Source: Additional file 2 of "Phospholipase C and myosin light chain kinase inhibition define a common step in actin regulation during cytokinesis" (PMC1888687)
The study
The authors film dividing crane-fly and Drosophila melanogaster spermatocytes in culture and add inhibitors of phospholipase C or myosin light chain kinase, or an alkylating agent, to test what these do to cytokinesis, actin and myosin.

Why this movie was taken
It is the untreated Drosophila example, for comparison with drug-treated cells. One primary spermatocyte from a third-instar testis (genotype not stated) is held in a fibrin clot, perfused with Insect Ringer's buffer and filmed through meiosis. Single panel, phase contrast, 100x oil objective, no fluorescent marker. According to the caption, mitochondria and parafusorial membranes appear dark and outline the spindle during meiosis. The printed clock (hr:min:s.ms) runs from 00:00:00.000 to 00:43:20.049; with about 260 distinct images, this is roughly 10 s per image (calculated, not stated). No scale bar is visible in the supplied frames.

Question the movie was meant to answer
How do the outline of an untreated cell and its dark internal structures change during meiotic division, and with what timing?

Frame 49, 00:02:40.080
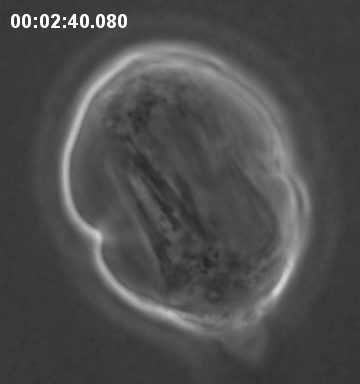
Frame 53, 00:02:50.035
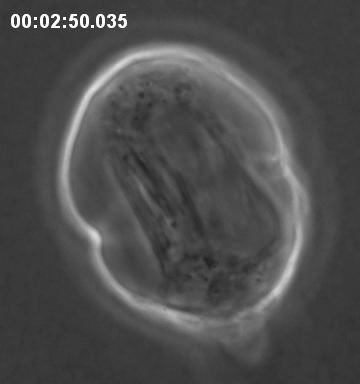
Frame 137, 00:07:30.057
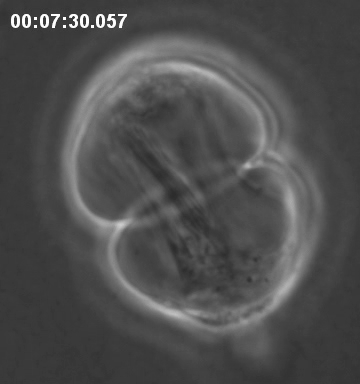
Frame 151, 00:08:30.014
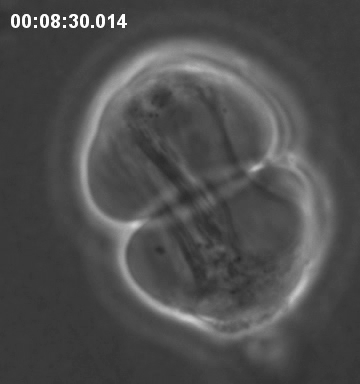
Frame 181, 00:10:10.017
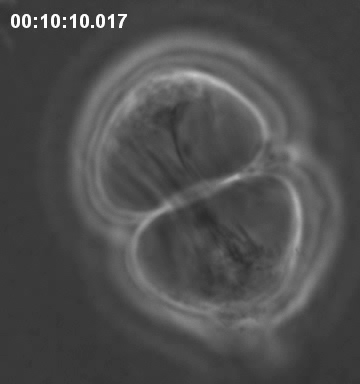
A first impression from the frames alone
The flank that furrows first ends up contributing the shorter inner path; the late, crumpled flank supplies the longer one. Frames: by 02:40 the flank beside the dense sheath bundle has a sharp notch while the opposite flank has only a folded patch. By 22:10-23:30 the early flank's inner end is a short way inside its outer cleft, whereas the late flank's boundary runs most of the way across to the waist. The dense bundle lay nearer the early flank from the first frame. Established: the central spindle and cortical microtubules direct ring assembly, and asymmetric ingression occurs in other cells, often with the leading side travelling farther. Inference: the early flank may stall when it meets the sheath, with the freer side then completing closure, so the initial placement of mitochondria and membranes would predict the bridge's position. The alternative is that the bridge simply forms over the midzone, which was off-centre from the start.

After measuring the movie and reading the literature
Off-centre bridge real; "late" flank was not late
In one dividing fly sperm-mother cell the final bridge lies off-centre because one side folded in about twice as far as the other, but with cell drift removed the two sides moved in by similar amounts for the first seven minutes, so the idea that the first side to furrow is stopped early is not supported.

The proposed mechanism could not be tested: these movies have no depth series, no labelled ring or spindle, and no displaced bundle. What follows describes one untreated Drosophila spermatocyte.

As it pinches into two, its last bridge does not lie in the middle. The first reader noticed that the flank with the early sharp notch, beside the dense bundle of mitochondria and membranes, ended with the shorter inner path, and proposed that it stalls against the bundle while the later flank finishes.

The end state is real. Relative to the cell's midpoint, by 22:10-23:30 the left side has moved in about 46-58 px and the right 122-132 px, leaving the waist some 37 px off-centre on a starting half-width of 111 px. Readings are by eye and jump by 10 px or more across focus changes, less than the final difference. From 16:20 to 23:30 the right end advances roughly 34 px and the left about 7, if the bright streak on the right is its inner end.

The beginning is not as described. The left notch has the deeper dent (7.0 against 4.3 px at frame 45). But the cell slides about 10 px rightward in seven minutes. With this removed, edge travel is similar: left leads by 0.8-2.6 px at frames 17-25, then it is 8.7 left and 12.3 right at frame 49, and 27.4 and 28.6 at frame 129. The right flank looks late because its folded edge is doubled and out of focus. The decisive interval, about 08:40 to 16:20, is broken by focus changes, and both inner ends appear only at one such jump. No contact and stall was filmed.

Other cells do not rescue the rule: 1 of 2 completing cells fits. In the untreated crane-fly cell the leading flank travels farther, 81 against 15 px. In the ML-7-and-wash Drosophila cell the bundle-side flank travels less, 61 against 90 px, but after a drug and beside debris. In S4, before drug, the first flank was ahead, 41 against 34 px (all).

The simplest account, at about 45%, is that the ring closes on the dense bundle, already left of centre. Against it, the whole dark sheath was only 6-8 px off-centre, and the ring may have carried the bundle. Attachment or tilt remain possible.

The paper shows this cell in Fig. 2B and plots only its diameter in Fig. 2E; the passages read do not discuss flanks. Eccentric closure is known, most closely in C. elegans, and moving the spindle relocates furrows in grasshopper spermatocytes. This is an ordinary kind of event with an unsupported mechanism.

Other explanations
1. First reader's stall model, about 12%. For: left end moves about 7 px from 16:20 while right advances about 34; a left lead of 0.8-2.6 px at frames 17-25 and the deeper left dent. Against: that lead is within error and gone by frame 33; the left end's arrival was not filmed, so no contact-then-stall was seen; in S1 the leading flank goes farther, 81 against 15 px.
2. Mechanical asymmetry (attachment, folded membrane on one side), about 23%. For: folds on the right edge; adhesion and blocked cortical flow skew rings elsewhere. Against: in HeLa the attached side ingresses less, whereas here the folded side goes farther; attachment is not visible.
3. Projection or focus effect (tilted ring, flanks read in different planes), about 20% as the main cause. For: focus jumps, double outlines and non-monotonic readings. Against: the roughly 2:1 difference persists over 16:20-23:30 through several focus levels.

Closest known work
Nearest: PMC10709429 (opened, passages): unilateral cytokinesis is widespread; an off-centre spindle induces furrowing on the nearer side; ring eccentricity correlates with the normalised leading/lagging time lag (r=0.93) in C. elegans. Same: eccentric closure. Different: no clear time lag found here, in one cell with an unfilmed gap. What is left as new is only that one-cell description.
PMC12013513 (opened, passages): leading and lagging edges in the C. elegans zygote, anillin-dependent.
PMC4949487 (opened, passages): HeLa substrate attachment makes the attached side ingress less.
PMC8870657 (opened, passages): review of Drosophila male meiosis; peripheral and interior microtubules coalesce as the furrow ingresses; mitochondria line the spindle. No flank comparison in passages read.
PMC2654139 (opened, passages): moving the spindle in grasshopper spermatocytes relocates actin and furrows.
PMC5715026 (not opened; abstract in search): central spindle shape and symmetric ingression in renal cells.

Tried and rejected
Silhouette hull depth after frame 155: the mask broke into the cell interior (frames 177, 211 and later), so those depths were discarded and only overall extents used. Dark-profile extent of the sheath reached the cell shadow and was not used. The kymograph could not follow inner ends between frames 139 and 291 because of focus jumps. S4 before drug: first-notched flank 41 px, other 34 px, waist central; incomplete so not counted, but its direction is against the rule. S8 cells are blocked and blebbing. S1, S4 and S9 values are hand-read with hand-set midpoints.

